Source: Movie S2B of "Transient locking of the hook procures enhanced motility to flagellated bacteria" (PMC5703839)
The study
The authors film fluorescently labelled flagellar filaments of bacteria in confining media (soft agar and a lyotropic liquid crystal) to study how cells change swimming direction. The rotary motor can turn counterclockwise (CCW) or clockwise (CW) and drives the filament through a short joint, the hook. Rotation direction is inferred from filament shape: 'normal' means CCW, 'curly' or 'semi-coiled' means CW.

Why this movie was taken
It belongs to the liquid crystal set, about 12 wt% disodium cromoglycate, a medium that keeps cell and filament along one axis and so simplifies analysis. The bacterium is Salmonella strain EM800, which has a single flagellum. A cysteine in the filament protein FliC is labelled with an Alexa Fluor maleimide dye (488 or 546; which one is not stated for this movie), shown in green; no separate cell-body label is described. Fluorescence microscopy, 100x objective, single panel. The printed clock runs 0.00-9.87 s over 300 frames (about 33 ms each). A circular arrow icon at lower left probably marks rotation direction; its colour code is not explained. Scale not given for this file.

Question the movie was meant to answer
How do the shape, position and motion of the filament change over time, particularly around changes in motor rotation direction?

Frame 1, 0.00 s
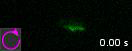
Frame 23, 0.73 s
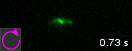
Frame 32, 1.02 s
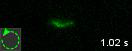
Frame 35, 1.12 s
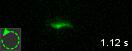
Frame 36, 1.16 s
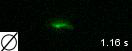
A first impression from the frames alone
Swimming direction follows the side on which the filament lies, not the marked rotation state. Seen: solid-arrow runs go both ways (0-0.73 and 4.92-8.0 s against 1.7-4.0 s). The dashed state at 9.04-9.87 s continues in the same direction as the solid run before it. Established: a left-handed normal helix turning CCW and a right-handed curly helix turning CW push the same way along their axis. Inference: because rotation sense and handedness flip together, thrust stays toward the base, so filament side sets the course.

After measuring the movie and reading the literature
Flagellum orientation, not spin direction, sets swimming course
In a few filmed one-flagellum bacteria, the cell kept its course when its motor was marked as changing spin direction and turned back only when the flagellum was swung over to its other side, which the source paper already reports and explains.

Two tests that would settle the mechanism cannot be run: handedness and rotation sense cannot be read from these blurred 2D frames, and no motor-locked strain was filmed. What can be tested is travel direction against the marked state and against flips of the filament.

In S2B a single-flagellum Salmonella cell moves along one axis of a liquid crystal. The solid-arrow state drives it left at 15.8, right at 15.9 and left again at 15.1 px/s. Course is kept at 4 of 4 decidable switches without a flip, with one more undecided because frames 31-35 are too few. Course reverses at 2 of 2 episodes in which the filament folds and crosses over. Two dashed spells are slow, and their base-edge fits reach zero at one threshold.

Adding S2A, S2C, S3A and S4A, course is kept at 7 of 9 switches without a flip, undecided at 2, and reversed at none. All 4 full flips reverse the cell and both aborted flips do not. The second undecided switch is in S2C, where the filament was still unwinding and its centroid moved the other way. In multi-flagellated S6 a filament leads a cell that keeps moving that way, so the rule is claimed only for the single-flagellum cells counted here.

One refinement: a dim body halo leads the filament in rightward travel but overlaps it in leftward travel. So the filament does not always trail the body; the cell goes where the base end points, and that base position is partly inferred.

The paper's key makes solid magenta CW and right-handed, dashed green CCW and left-handed. This cell is thus mostly CW, like the supplement's CW-dominant case. Filaments are longer in dashed spells (16.6-19.2 versus 15.2-16.1 px), as a curly-to-normal change predicts.

The explanation offered, that handedness and rotation sense change together and thrust stays toward the base, is given in the paper: opposite helicity, so 'the filament then continues to push the cell in the same direction'. It counts 65 of 146 continuous runs, names S2B as showing cases A and C, and draws them in Fig 5. A later model says the force always points toward the cell body (PMC8291660), and E. coli fixed in curly form does reverse on switching (PMC7522084).

The finding is real and supported, and it is the source paper's own result; nothing of it is new. A possible speed advantage of curly runs appears in S4A and parts of S2B but not in S2A, so I give it little weight.

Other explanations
1. Drift or flow: equal speed both ways (15-16 px/s) with turns locked to flips argue against it; about 1%.
2. Icon circularity: the icon is the authors' call from filament shape, so state and shape are not independent. Direction is independent of it, and length changes with it, but motor sense itself is untested. About 4% that mislabelled short spells matter.
3. Partial conversion or near-stall in dashed spells: fits the slow 124-138 and 250-264, but not 275-300 (12.6 px/s for 0.85 s) nor long CCW runs in S2A; inertial coasting is impossible at low Reynolds number (established). About 2%.
4. Vibrio-like reversal, same helix with opposite rotation: predicts reversal at a switch without a flip; 0 of 7 decidable switches. Under 1%.

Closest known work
Nearest: PMC5703839 (source, opened): same observation, same reasoning, far larger counts. Nothing of the finding is left as new.
PMC8291660 (opened): E. coli tumbling theory; propulsive force of normal left-handed and semi-coiled right-handed helices always points toward the cell body. Same physics; differs in being a model, multi-flagellated, semi-coiled.
PMC7522084 (opened): E. coli with filaments fixed in curly form swims backward on motor switching; the converse control. Cites a normal-to-curly bundle pushing the cell the opposite way.
PMC7326100 (opened): cheY-deleted E. coli reverses when the bundle rolls to the other end with no motor switch; direction follows bundle position.
PMC11853445 (opened): review of rotation, handedness and position states.

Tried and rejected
Body location by dim signal beyond the filament ends worked for rightward runs only; the off-axis halo then showed overlap in leftward runs. First S4A speeds were spoilt by a threshold; redone with edge tracking. My first reading counted S2C as keeping course at its CW-CCW switch; edge tracking shows this is undecided, so it is withdrawn. My earlier statement that edge tracking gives the same sign in every longer spell holds for fitted values, but the base-edge errors in 124-138 and 250-264 reach zero at one threshold. Suspected Fig 3 was a mirror of S2A; by eye it is a 180° rotation, which keeps handedness.

